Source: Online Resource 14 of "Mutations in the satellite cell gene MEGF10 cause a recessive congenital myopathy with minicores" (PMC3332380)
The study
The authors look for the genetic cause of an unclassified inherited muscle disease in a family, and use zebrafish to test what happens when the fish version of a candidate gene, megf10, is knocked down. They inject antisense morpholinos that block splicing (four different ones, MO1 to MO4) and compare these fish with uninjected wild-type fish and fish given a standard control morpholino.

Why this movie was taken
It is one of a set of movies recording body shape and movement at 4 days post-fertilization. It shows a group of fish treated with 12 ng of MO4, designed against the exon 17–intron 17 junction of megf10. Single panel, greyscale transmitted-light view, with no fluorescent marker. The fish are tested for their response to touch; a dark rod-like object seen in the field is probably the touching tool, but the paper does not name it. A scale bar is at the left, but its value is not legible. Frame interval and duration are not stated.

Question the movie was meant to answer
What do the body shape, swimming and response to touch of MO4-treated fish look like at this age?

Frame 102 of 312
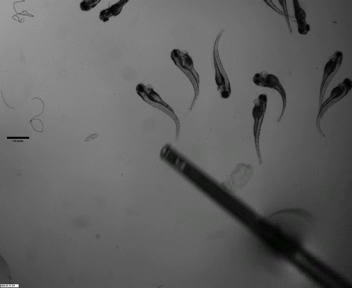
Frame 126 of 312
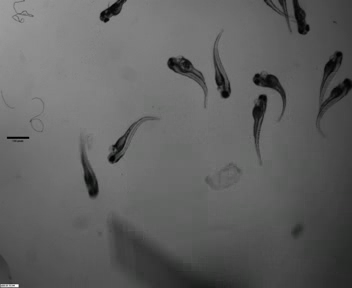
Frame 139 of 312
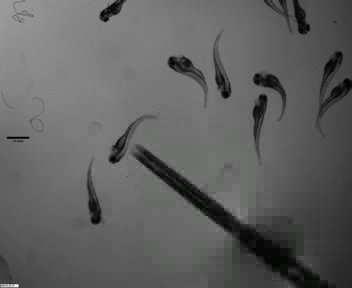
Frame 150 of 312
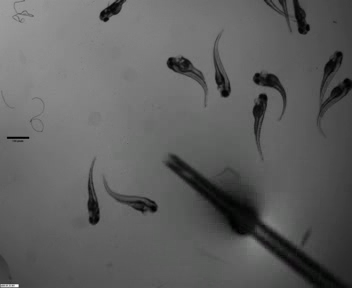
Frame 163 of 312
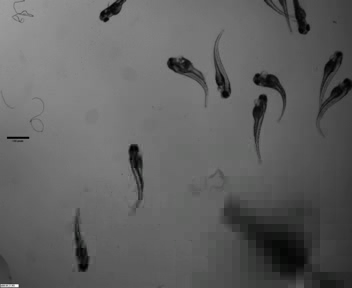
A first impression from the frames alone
One curved larva makes three successive large turns, all in the same rotational direction and toward its concave side. In the frames, this larva's heading swings between 102 and 111, between 139 and 146, and between 155 and 163. I read all three swings as counterclockwise in the image, summing to nearly a full circle. Its resting curve keeps the same sense throughout, and each turn is toward the inside of that curve. The notes treated the turns one by one and said a single turn could not show a bias; three in a row make it worth testing. In normal touch escapes the first bend is usually away from the stimulus (established), so direction should follow the side touched. A fixed turn side would point to body shape, unequal left and right muscle, or a roll or balance fault (inference). The path of each turn falls between images, so a longer rotation the other way is not fully excluded.

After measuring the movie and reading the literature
Curved side-lying larva turns leftward three times
After three touches one bent fish larva ended about 100 degrees further round in the same direction each time (3 of 3), towards the inside of its tail curve; it lay on its side, so the curve is mainly towards its back, and why it turns that way was not tested.

The tests that would decide the cause (touching left and right sides in alternation, scoring the first bend at high speed, recording roll) cannot be run on these files. What follows is an observation in one larva with an inferred explanation.

Zebrafish larvae given a megf10 morpholino often have bent tails and move badly. The first reader noticed one bent larva that seemed to turn the same way after three touches. It does, 3 of 3. The movie holds each real image for six frames, leaving 52 distinct images. Headings go 141, 237, then 236 to 342, then 346 to 102 degrees: net left turns of 96, 106 and 116. Blurred intermediates in turns 1 and 3 lie on the counterclockwise path; the path of turn 2 is inferred.

The tail is concave on the left of the heading in 9 of 9 measured images. But the animal is seen in profile, belly to the right of its heading. It lies on a flank and the inside of the curve is mainly its back. The curve is therefore not evidence for unequal left and right muscle.

By eye the tool is on the left for two turns and on the belly side for the third, yet all end leftward. That leans towards body shape over touch side. Limits: contact is partly hidden, three same-way turns by chance happen one time in four, and in turns 1 and 3 the tool could itself have pushed the fish counterclockwise.

Other fish give mixed support. A second side-lying, concave-left larva rotates leftward in two moves, and a third move of about 180 degrees has no readable direction. A nearly straight larva turns right by 43 degrees. In the MO2 movie OR11, a strongly bent fish, concave left, turns leftward first after 3 of 3 touches, but three of its four later moves are shorter clockwise. OR10, bent the other way, gives 14 clockwise and 7 counterclockwise steps; OR12 is unresolved. The one control fish stays straight and leaves.

The authors already score 'rotating in circles' and describe a fish that could only rotate; Fig. 3 counts abnormal fish but not turn side. Manganese-treated larvae combine sideways posture, curved spine and circling, attributed to one-sided tail bends.

So the turns are real, the direction rule is not established beyond this larva, and the nearest reading is ordinary: a bent, side-lying larva whose shape turns escape into rotation (about 0.45), with chance and tool push still open.

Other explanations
(1) The tool pushed the body. 0.2. For: in turns 1 and 3 the tool moves up against tail/belly in the sense that gives counterclockwise rotation. Against: the tight bend within one exposure in turn 1 looks active; in turn 2 the contact near the head would push it the other way, and the fish moved about 60 px (by eye).
(2) Chance run of three with ordinary stimulus-driven escapes. 0.25. For: n=3; turn 3 goes away from the tool; OR11's later moves are mixed; larva F turned away from the tool. Against: turns 1 and 2 end towards the tool side, though net heading is not first-bend side.
(3) Unequal left and right muscle. 0.05. The visible curve is mainly dorsal, so it is not evidence for this; no muscle data for MO4 in what I read.
(4) A balance fault as cause of direction. 0.05. Side-lying fits it, but also weak muscle or an uninflated swim bladder; no test here separates them.

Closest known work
Nearest: PMC3332380 (source, opened): same fish set, rotation after touch and curved tails; turn sense not given in passages read.
PMC4213728 (opened, passages): manganese-treated larvae float sideways, have curved spines and swim in clockwise or anticlockwise circles, which the authors attribute to long unilateral tail bends. Same combination of posture, curve and circling; different cause.
PMC4904276 (opened, passages): physical touch gave 100% contralateral turns (8 larvae, head embedded, 30-34 hpf): the normal rule, at a younger age and with first bend scored.
PMC8685292 (abstract only): sustained individual left/right loop bias in light search; not touch.
PMC2717804 (abstract only): belladonna looping, linked to vision.
Left as new: only the match of turn sense to resting curve in one side-lying MO4 larva, 3 of 3 turns.

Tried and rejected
Treating 312 frames as 312 time points (52 distinct images). My earlier statement that all OR11 bouts were net counterclockwise: withdrawn, since three of four later moves are shorter clockwise. Automatic rotation sense for OR10 and OR12: steps near 180 degrees alias; a first attempt gave no output. Fits of larva D at f180, larva F at f300 (truncated) and OR11 at f24 caught wrong or partial objects. D's 19->201 turn: no readable direction. On-screen time label: too few pixels. Identities in frames 60-66 ambiguous, not counted.

